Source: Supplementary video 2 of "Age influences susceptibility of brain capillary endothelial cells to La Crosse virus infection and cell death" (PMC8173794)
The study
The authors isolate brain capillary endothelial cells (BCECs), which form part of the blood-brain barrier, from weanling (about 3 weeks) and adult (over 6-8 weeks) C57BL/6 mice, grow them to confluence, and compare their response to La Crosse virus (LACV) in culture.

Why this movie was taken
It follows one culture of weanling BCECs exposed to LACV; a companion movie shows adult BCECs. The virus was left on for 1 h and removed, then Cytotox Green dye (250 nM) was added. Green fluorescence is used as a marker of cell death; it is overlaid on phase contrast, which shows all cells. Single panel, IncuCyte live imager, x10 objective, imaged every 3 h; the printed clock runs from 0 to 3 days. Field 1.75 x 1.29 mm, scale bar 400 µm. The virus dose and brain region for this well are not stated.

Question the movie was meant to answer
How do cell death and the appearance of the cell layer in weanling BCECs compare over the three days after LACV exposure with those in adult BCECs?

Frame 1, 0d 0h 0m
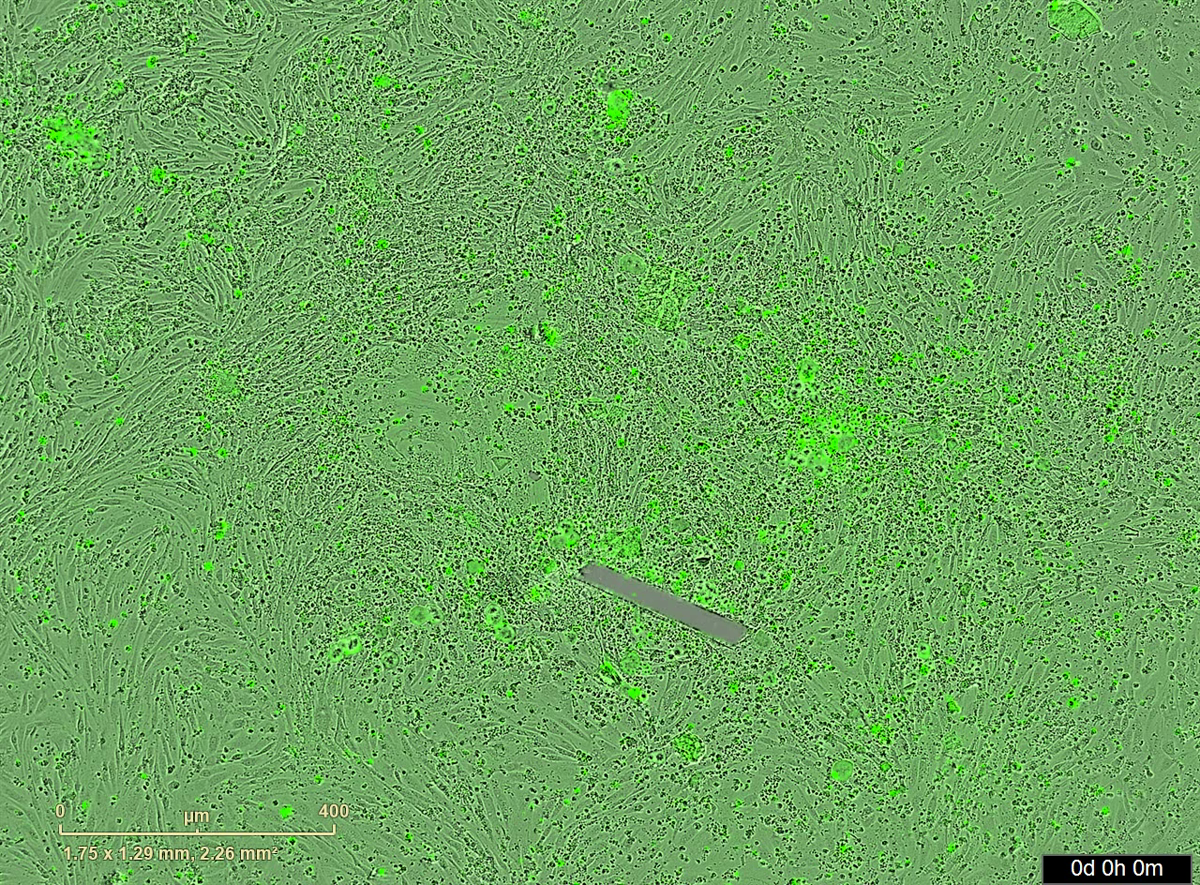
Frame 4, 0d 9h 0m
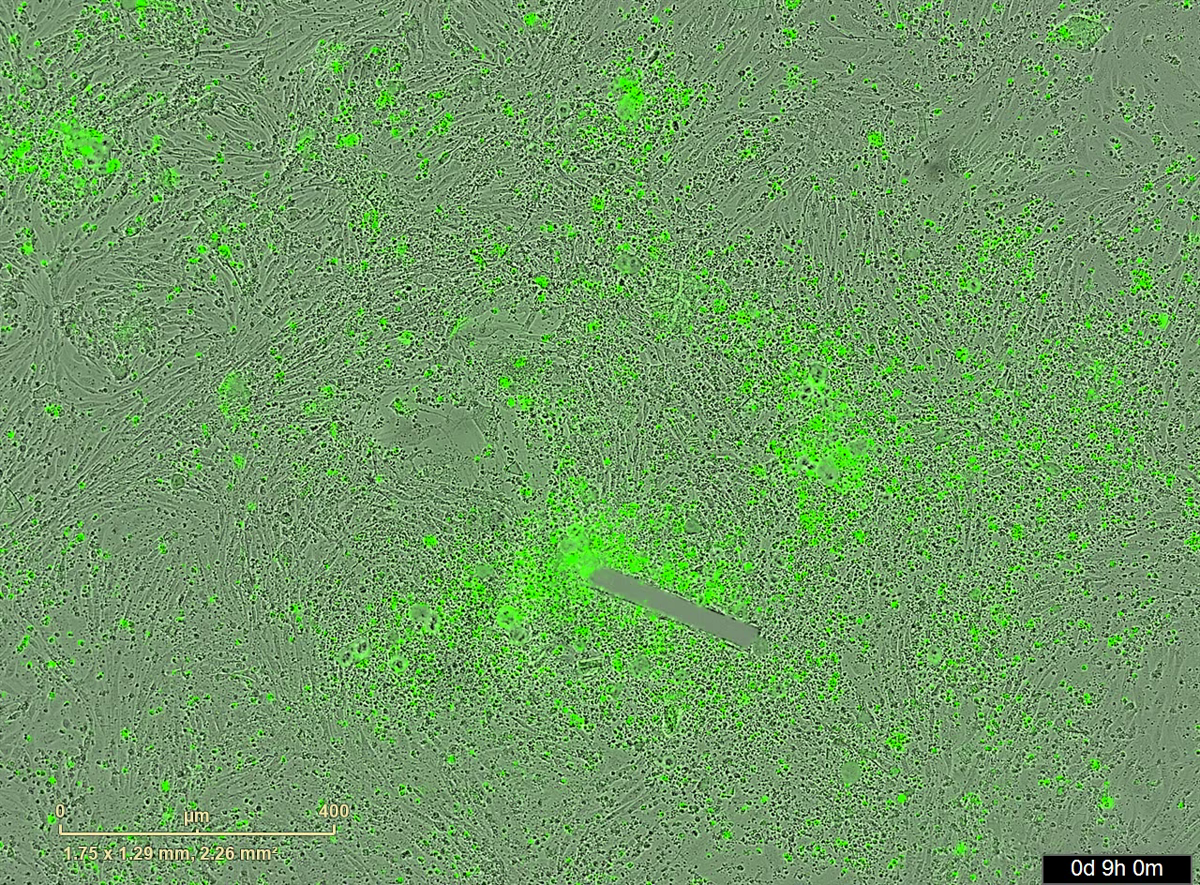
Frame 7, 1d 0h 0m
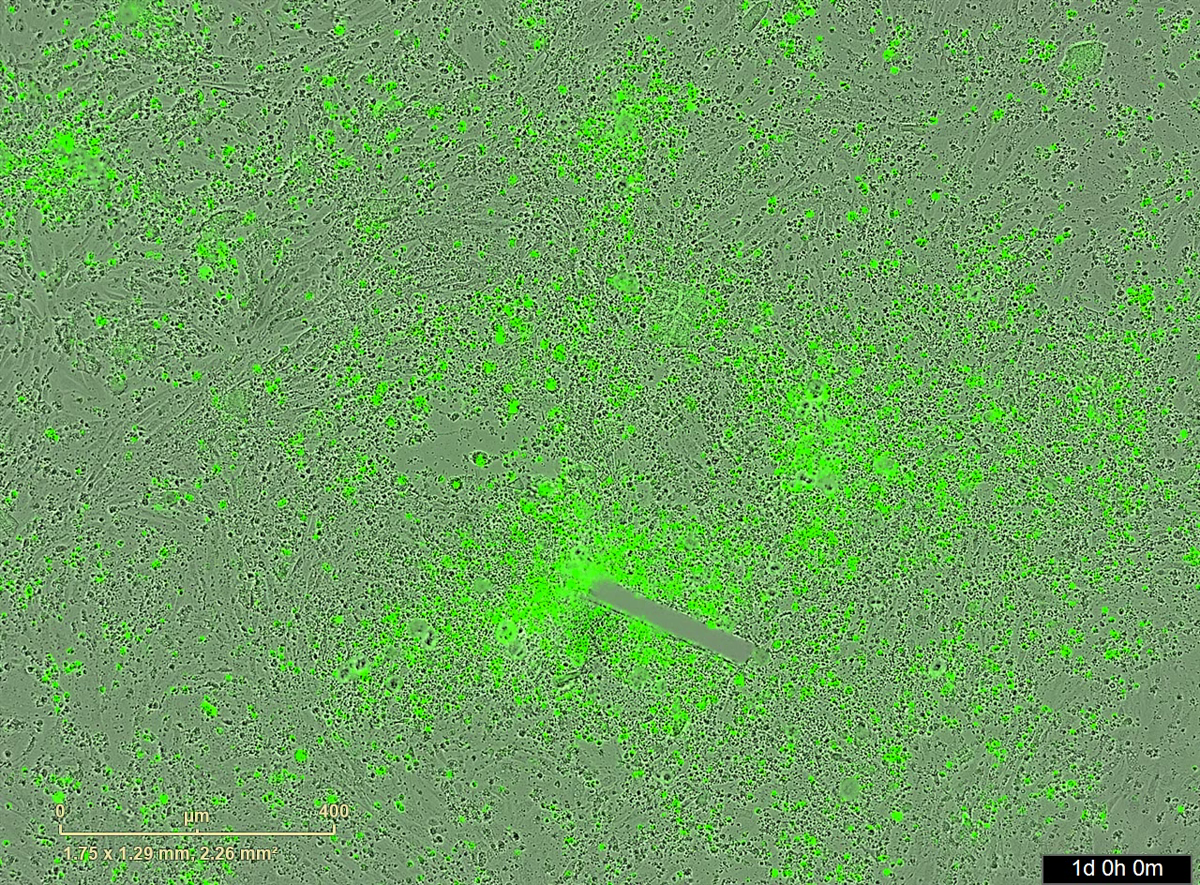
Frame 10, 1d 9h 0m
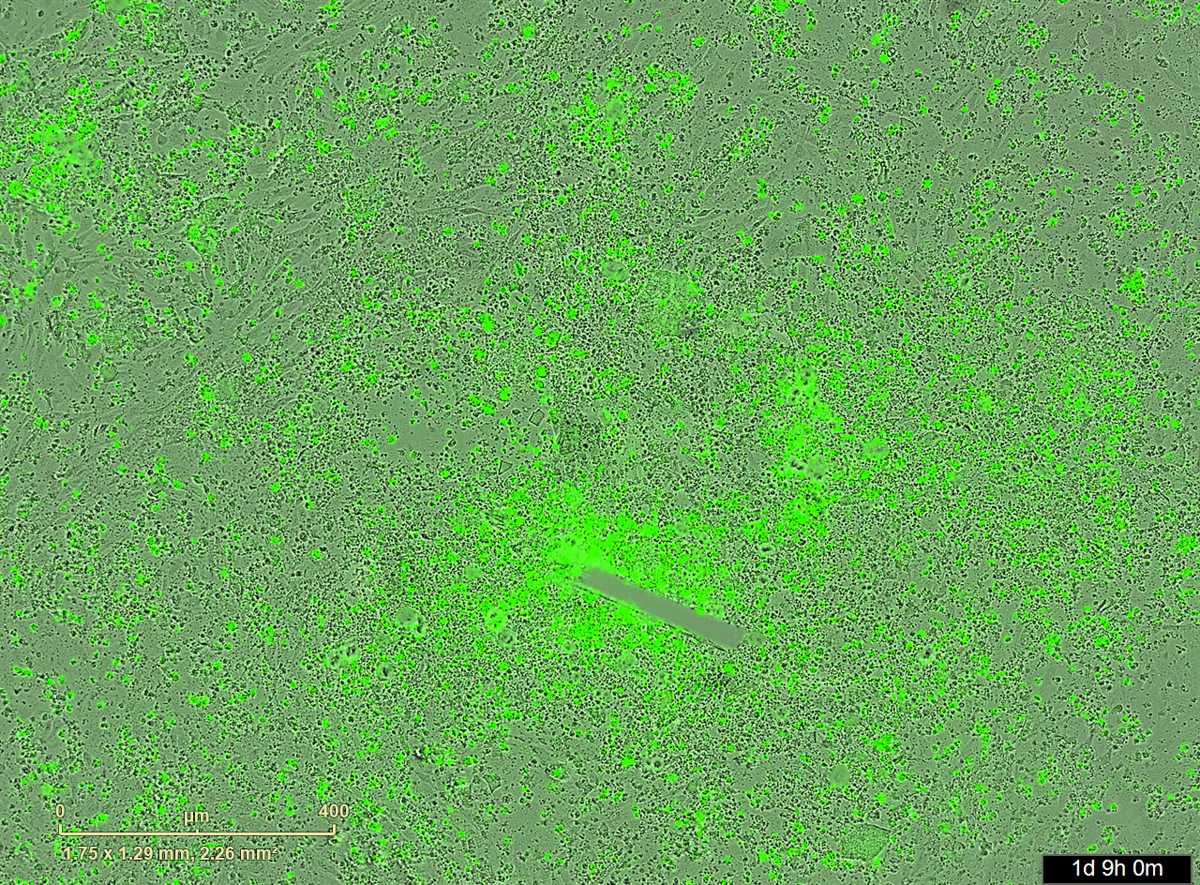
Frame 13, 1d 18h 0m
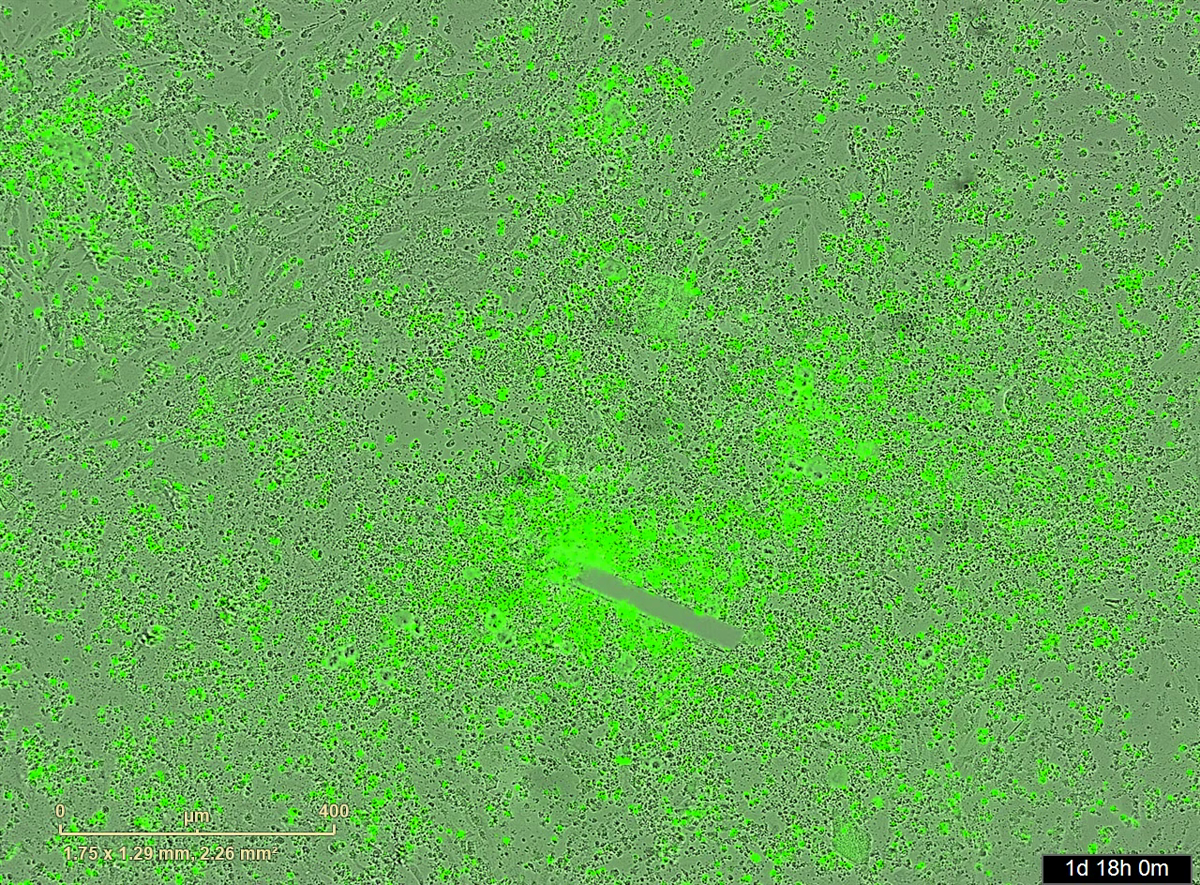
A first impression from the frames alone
The visible endothelial layer is lost within a short window, ahead of dye uptake. Seen: streams are clear at 12 h (frame 5), broken at 21-24 h and nearly untraceable by 27-33 h. Over the same places Cytotox Green rises only gradually and stays mainly on small loose bodies. No retracting sheet edge or advancing hole is caught, so the layer seems to fade in many places at once. Known: adhesion and junctions can fail before membranes rupture, and dye uptake is a late death marker. Inference: the barrier may be lost many hours before a dye-based assay reports it, through detachment, extreme flattening or synchronous rounding. The clock jumps from 12 to 21 h, so the key transition is largely unsampled. Debris cover and a focus change remain partial alternatives.

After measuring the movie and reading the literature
Spindle-cell pattern fades before local dye rises
In one virus-exposed culture of brain vessel cells from young mice, the pattern of aligned spindle cells faded, mostly by 21-27 hours and before most of the local rise in dead-cell dye, but flat cells remained in places, so loss of the whole layer or its barrier is not shown.

Three tests that the strong claim needs cannot be run: a mock phase movie, images between 12 and 21 h, and a barrier measure. One came out against it: the layer is not wholly lost, because flat cells remain in 2 of 3 regions viewed closely at 27-33 h and later.

What is seen is narrower. In one field of one weanling culture exposed to LACV, the streams of aligned spindle cells fade. Orientation coherence falls between 12 and 21 h in 22 of 24 stream-rich tiles, and all 24 pass half of their fall by 27 h. Mean coherence goes from 0.202 at 9 h to 0.123 at 27 h, then levels near 0.11. Debris cover and sharpness are nearly constant across 12-24 h. The speed is unknown, and the decline was already under way at 9-12 h. Small gaps open in the lower left.

Does this come before dye? Over the streams, mostly yes: coherence reaches its half-point earlier in 24 of 24 tiles by median green, and in 18-20 of 24 by dye-positive area, with 3-4 reversed. Elsewhere, no: strongly green loose bodies rise from 4% to 18% by 12 h, nearly half of their final 36%. The published curve shows mock weanling wells rising similarly in the first 12 h and separating mainly after 24 h. Early dye is therefore not specific to virus. The adult culture also fades, more weakly, in 15 of 24 tiles.

The paper reports that weanling olfactory-bulb cells start losing contacts at 24 hpi. Its 10 MOI images show broad ZO1-positive islands with gaps at 24 h and spread survivors at 72 h, with mock layers intact. The best reading is contact loss, partial detachment and spreading of survivors, then accumulating death (0.7). That virus drives it in this well, and how much is detachment, is inferred.

Nothing here measures barrier function. Endothelial leak without cytotoxicity is known for inactivated influenza, TEER can fall without death in CVB3 infection, and membrane-impermeant dye is a late mark of virus damage. What is left as new is the order of two signals within one field: a modest caution about dye-only readouts. The deciding test is frequent phase imaging of mock and infected weanling wells at 10-30 h with TEER.

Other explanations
1. Mainly flattening or realignment of surviving cells, little true loss by 33 h. For: flat cells in 2 of 3 regions. Against: smooth gaps in the lower left, gaps at 24 hpi in supplementary fig. 1D/L. 0.17.
2. Handling or culture ageing unrelated to virus. For: adult fades too (15 of 24 tiles); mock weanling dye rises like infected in the first 12 h. Against: mock weanling layers look intact in every stained series, 24-72 h. Not testable in the movies. 0.09.
3. Debris cover or focus. Against: both near-constant over 12-24 h. 0.04.
Separate point: dead cells may detach or lose DNA, so dye may under-report rather than lag; the overlay cannot tell.

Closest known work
NEAREST: PMC8173794 (source, opened). Same cells, virus and wells; reports contact loss at 24 hpi and plots the dye. Left as new: only the within-field order, in 1 field.
PMC8310316 (passages opened): live imaging of virus plaques in Vero cells; chromatin condensation precedes membrane-impermeant dye uptake. Same principle, other virus, cell and early marker.
PMC8209705 (passages opened): Rift Valley fever virus (a bunyavirus) in Vero; impedance falls when cells round up, detach or are infected. An adhesion-type readout; no layer-versus-dye comparison in passages read.
PMC3480371 (passages opened): influenza in lung endothelium; leak mostly caspase-dependent with replicating virus, but replication-deficient virus causes leak with claudin-5 loss and no cytotoxicity. Barrier loss without death is thus known; barrier was measured there, not here.
PMC10149843 (passages opened): CVB3 in iBECs; TEER falls while the monolayer stays intact and viability is unchanged.
PMC10195820 (passages opened): same group; LACV at 6 and 24 hpi, cell loss at 72 hpi; no continuous layer-versus-dye timing in passages read.

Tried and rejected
Debris cover (steady) and focus at 12-24 h (steady) as main causes. Selection bias: tiles re-chosen on 3-6 h frames, drop persists. Green bleed into red: drop also in the green channel. Tile-by-tile link of coherence loss to dye gain: Spearman 0.23, p=0.27, no link shown. Link to gain in dark bodies: 0.45, p=0.027, 24 tiles; so some local rounding or debris cover may contribute. Debris-free gap texture falls in both movies and includes halos and focus, so not used as a measure of bare substrate. 'Abrupt' rejected: rate before the gap is no slower. 'Complete loss' rejected.

